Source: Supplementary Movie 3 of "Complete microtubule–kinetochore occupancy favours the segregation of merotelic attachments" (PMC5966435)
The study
The authors use low nanomolar doses of BAL27862, a drug that targets microtubules, on cultured human hTert-RPE1 cells (non-cancerous, immortalised retinal pigment epithelial cells). They ask why each human kinetochore, the chromosome's attachment site for the spindle, binds many microtubules, and test what the drug does to cell division.

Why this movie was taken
It is the control for the live imaging of mitotic timing, an example cell given only the solvent DMSO; a companion movie shows a cell given 12 nM BAL27862. The cells express H2B-mCherry (red, chromosomes) and EB3-eGFP (green, used as the microtubule marker). Single panel, wide-field fluorescence with a 40x objective, z-stacks at 2 µm steps; how the stack was flattened is not stated. One frame every 3 min, 10 frames. The printed clock (h:min:s) runs from -6 to 21 min; what its zero marks is not stated for the movie. Scale bar 10 µm.

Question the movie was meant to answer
How do the chromosomes and microtubules of a control cell change over the time filmed, and when does each change happen?

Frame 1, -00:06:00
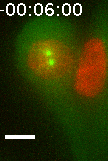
A cell preparing to divide must turn its microtubules into a bipolar spindle and attach every chromosome to it. Two centrosomes nucleate microtubules. Once the nuclear envelope breaks down, these microtubules reach the kinetochores, each of which in human cells eventually binds a bundle of them. In other work, unattached kinetochores hold back anaphase through the spindle checkpoint, so mitotic timing reports how well attachment is going. EB3 rides on growing microtubule ends, so its signal reports where microtubules are growing rather than the whole polymer; H2B shows the chromosomes. This DMSO cell sets the normal timetable against which a low dose of a microtubule drug can be judged.

The cell on the left is probably in prophase. Its centrosomes have duplicated and begun to part, appearing as two intense EB3 foci about 3 µm apart over the nucleus, which fits the rise in nucleation that normally comes before mitosis. The H2B still fills a smooth, round area about 15 µm across, so the chromosomes are probably still enclosed by the envelope, although this resolution shows neither the envelope nor individual condensed chromosomes. The surrounding cytoplasm has a rounded outline, consistent with mitotic rounding. The neighbour, with its elongated, even nucleus and no bright EB3 foci in view, looks to be in interphase.

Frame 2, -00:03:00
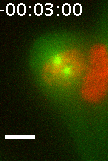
The mitotic cell is building its two spindle poles and pushing them apart while its chromosomes begin to look condensed. The EB3-rich centrosomes have moved from about 3 to nearly 5 µm apart in projection, their axis has swung by roughly 25°, and each focus has become broader with a hazier edge. This fits asters enlarging as more microtubules grow from each centrosome, although a change of focus could add to the blur. In other human cells, kinesin-5 (Eg5) slides antiparallel microtubules to drive this separation, so the same motor is probably at work here.

The H2B has gone from smooth to patchy, with a ragged edge and an area about 10% smaller, while the neighbour's nucleus keeps its even texture. This fits chromosomes compacting in late prophase, though single chromosomes are not resolved and there is no sign of a plate. More EB3 haze lies over them, but it could come from asters above the nucleus, so envelope breakdown cannot be called yet. The cell outline has drawn in somewhat, consistent with continued rounding. The neighbour remains in interphase; it shifts in the same direction as the mitotic cell, so part of that displacement is probably drift.

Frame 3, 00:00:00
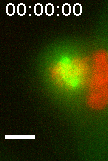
The mitotic cell has entered prometaphase and its microtubules have reached the chromosomes. EB3 no longer sits in two separate foci. It now fills the space between the poles, forming a short, broad bipolar spindle through the H2B region. Microtubules growing this densely where the nucleus was imply that the envelope has broken down since -3 min, so clock zero may mark that event, although the envelope itself is unlabelled. The poles moved from nearly 5 to about 8.5 µm apart in projection, faster than in the previous interval. Sliding of newly overlapping microtubules by Eg5 could drive this, though tilting of the axis into the image plane could add to it.

The chromosomes are not yet aligned: H2B remains diffuse and extends to both sides of the spindle, with no compact plate. In other human cells, early prometaphase chromosomes often form a ring around the spindle, which would fit this spread but is not resolved here. Kinetochore attachment is probably beginning, but cannot be seen directly. The neighbour remains in interphase.

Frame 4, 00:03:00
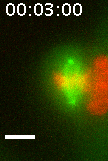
The mitotic cell is in mid to late prometaphase: its spindle has lengthened and its chromosomes are gathering at the equator. The poles have moved from about 8.5 to 13 µm apart, the largest step so far, and EB3 now tapers toward each pole in a fusiform spindle. Eg5 sliding of antiparallel microtubules probably drives most of this, although an axis swinging into the image plane could exaggerate it; the axis has also turned by roughly 15° in projection.

H2B has condensed from a diffuse spread into a band about 5 µm thick crossing the spindle midway between the poles. The band is at least 11 µm long, since its far end merges with the neighbour's nucleus. It remains thick and ragged, so a tight metaphase plate has not formed. Its ends project beyond the EB3-rich body, which fits the chromosome ring suggested earlier. In other human cells, CENP-E and chromokinesins help bring chromosomes to the equator as kinetochores gain end-on microtubules; such attachments are probably forming here, but are not resolved.

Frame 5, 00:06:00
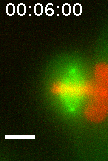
The cell is nearing metaphase. Its chromosomes have drawn into a straighter, narrower band at right angles to the spindle axis, with the H2B band thinning modestly from about 5 to 4.4 µm. The chromosomes are probably becoming bioriented, with sister kinetochores held from opposite poles and kept near the equator by microtubule dynamics and motors such as chromokinesins. The band still has fuzzy edges and reaches beyond the EB3-rich body, so full alignment cannot be called, and one end meets or overlaps the neighbour's nucleus.

The rapid lengthening of the spindle has stopped: the poles are about 13 µm apart, within about half a micrometre of before, while the EB3 body has broadened at the equator from about 8 to 9 µm. Growing bundles of kinetochore microtubules could be balancing Eg5's outward push, though so small a change in length could also be tilt. The sister chromatids have not separated. The neighbour remains in interphase and shifts along with the mitotic cell, so that shared movement is probably drift.

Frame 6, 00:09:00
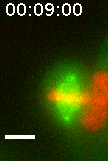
The cell has reached metaphase or is very close to it: its chromosomes are held at the equator by a spindle of nearly steady length. The H2B band has stopped thinning and stays at about 4.3 µm, so the chromosomes are probably as tightly aligned as they will become. It lies midway between the poles and shows no split, so sister chromatids are still joined. The spindle axis has turned by about 5° and the band has turned with it, staying at right angles. This fits chromosomes mechanically coupled to both poles, probably through bioriented kinetochores.

The poles are about 13.5 µm apart, a difference from 6 min small enough to be tilt or measurement scatter. EB3 remains dense in both half-spindles, so microtubules are still growing while overall length barely changes. In other human cells, anaphase waits until the last kinetochores satisfy the checkpoint; whether any remain unattached cannot be seen. The interphase neighbour shares the cell's displacement, again indicating drift.

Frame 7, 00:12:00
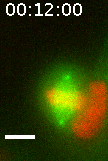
The cell has probably just begun anaphase, with its sister chromatids starting to part. The H2B band has thickened along the spindle axis from about 4.3 to 5.6 µm, after holding steady between 6 and 9 min, and has thickened along nearly its whole length. The poles have moved from about 13.5 to 15 µm apart and their EB3 foci are still sharp, so simple defocus is an unlikely cause. No clear gap divides the band, so loosened alignment or a tilted plate is still possible until two masses are seen.

In other human cells, satisfying the checkpoint lets APC/C trigger securin and cyclin B destruction, freeing separase to cut the cohesin joining sisters. That probably happened between 9 and 12 min. With envelope breakdown inferred between -3 and 0 min, this makes the interval from breakdown to anaphase 9 to 15 min. The band's edges have come no closer to the poles, so this early spread could reflect spindle elongation rather than shortening kinetochore fibres. EB3 remains strong through both half-spindles, so the spindle has not yet begun to lose growing microtubules noticeably.

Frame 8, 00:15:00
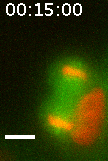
The cell is now clearly in anaphase: its sister chromatids have moved apart as two compact, parallel H2B plates about 17.5 µm apart, centre to centre. This supports the tentative call at 12 min, with anaphase starting around or just before that frame. No chromatin is visibly left between the plates, so segregation looks complete at this resolution.

The plates are farther apart than the poles were at 12 min (about 15 µm), so shortening kinetochore fibres (anaphase A) cannot explain the separation alone: the spindle must have elongated (anaphase B). Both probably occurred, but the sharp pole foci are lost, so their shares cannot be measured.

The spindle's intense EB3 signal has dropped sharply while the H2B plates stay crisp, so defocus is an unlikely cause and fewer microtubule ends are probably growing. The remaining EB3 fills the space between the plates diffusely, equally strong beside them and fading within a few micrometres outside, consistent with a central spindle. In other human cells, PRC1 and KIF4A organise this overlap zone, while sliding motors and cortical dynein help elongate the spindle. The cell has lengthened too, and its free side shows a shallow waist about 1 µm deep, so furrowing has probably started.

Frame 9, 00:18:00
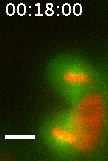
The cell is well into cytokinesis. On the side away from the neighbour, its cortex has drawn in by roughly 6 µm between the two chromosome sets, where only a shallow waist was present at 15 min. The furrow therefore became deep about 6 min after the inferred anaphase onset. On the side facing the neighbour the EB3-filled cytoplasm is indented much less, so the furrow looks lopsided, although the neighbour's own EB3 blurs that margin. In other cells, adhesion to the substrate or to neighbours can make furrow ingression unequal (PMC4949487); whether contact does so here is a guess.

The EB3 that filled the midzone has narrowed to a faint bridge, probably because the closing furrow is bundling the central spindle. In other human cells, centralspindlin there recruits Ect2, which activates RhoA and an actomyosin ring.

Chromosome separation has slowed: the H2B plates are about 19.5 µm apart, against 17.5 before, so the fastest movement is over. One plate has swung by roughly 15°, so they are no longer parallel, perhaps as its daughter rounds out. Both remain compact, with no visible decondensation. EB3 just outside each plate fits microtubules still growing from the poles.

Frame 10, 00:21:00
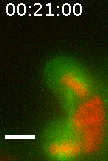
The cell is in late anaphase to telophase, still joined by an intercellular bridge while its two daughters reorganise. The EB3 bridge past the furrow is now a longer, continuous strand, consistent with central-spindle microtubules being bundled toward a midbody. The furrow is no deeper on the free side and no cut is seen, so abscission has not been shown.

The H2B masses are about 21 to 21.5 µm apart, against 19.5 at 18 min, so separation continues slowly; remaining anaphase B or daughters moving apart could explain it. The masses have pivoted in opposite senses, by roughly 40° and 25°, bringing their neighbour-side ends closer. Cortical pulling on astral microtubules or daughter reshaping could do this.

Both masses look softer-edged and dimmer, while the neighbour's H2B has not dimmed, so bleaching is an unlikely cause. Early decondensation or defocus could be; reformed nuclei cannot be called. Overall, this control cell went from inferred envelope breakdown to anaphase in about 12 min (9 to 15 min given the sampling), with a shallow waist at 15 and a deep furrow at 18.

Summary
A dividing cell uses two centrosomes to build a bipolar spindle, attaches each pair of sister chromatids to opposite poles, and then separates the sisters and its cytoplasm. At -6 min this control cell was probably in prophase, with EB3-rich centrosomes 3 µm apart over a smooth, rounded nucleus; by -3 min its H2B was patchy, as if chromosomes were condensing. By 0 min growing microtubules filled the chromosome region, implying that the envelope had broken down since -3 min. The poles reached about 13 µm apart by 3 min, probably through motor sliding, while the chromosomes gathered at the equator. The plate tightened until 6 min and held its thickness at 9 min, near or at full metaphase, with spindle length almost steady. Anaphase probably began between 9 and 12 min and was unmistakable at 15 min, when spindle elongation must have contributed to the 17.5 µm separation. By then the spindle's strong EB3 signal had dropped, the remainder filled the midzone, and a shallow waist had appeared. The furrow was deep at 18 min, and at 21 min the daughters remained joined by a microtubule-containing bridge.

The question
The movie answers this clearly for the order of events and partly for their exact times. Separated centrosomes gave way to a spindle between -3 and 0 min, chromosomes formed a band by 3 min and a tight plate by 6 to 9 min, sisters probably started parting by 12 min, and two sets were certain at 15 min. EB3 stayed strong in the half-spindles through 12 min, was weaker and spread through the midzone by 15 min, and narrowed into a bridge at 18 to 21 min. Three-minute sampling limits each time, so inferred envelope breakdown to anaphase took 9 to 15 min. Envelope breakdown is inferred, kinetochore attachment is unseen, and one cell cannot define normal timing or show what BAL27862 does.

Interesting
First, the centrosomes were less than 5 µm apart in projection shortly before inferred envelope breakdown, so most visible pole separation came afterwards. In other RPE-1 cells they usually reach opposite sides of the nucleus, on its shortest axis, before that point (PMC10791920). This cell may rely on prometaphase sliding to become bipolar. Confidence is low to moderate, because centrosomes separated in depth would look close together. Three-dimensional centrosome tracking with an envelope marker, plus timed Eg5 inhibition, would test it.

Second, the separated chromosome sets pivoted in opposite senses by roughly 40° and 25° between 18 and 21 min, their neighbour-side ends drawing closer, while the furrow had cut deeper on the free side than on the neighbour side. Contact might make furrowing or cortical pulling uneven. The pivot is clear; the cause is not, and the neighbour's EB3 blurs its side of the furrow. Membrane and myosin markers in isolated and touching cells would help.

Third, the neighbour's nucleus looked indented facing the chromosome plate at 9 and 12 min and smoothly convex at 15 min. The rounded cell may press on it. H2B where plate and nucleus meet is no brighter than either alone, which argues against simple overlap, but confidence is still only low to moderate. Confocal imaging with a lamin marker, with rounding blocked, would decide.

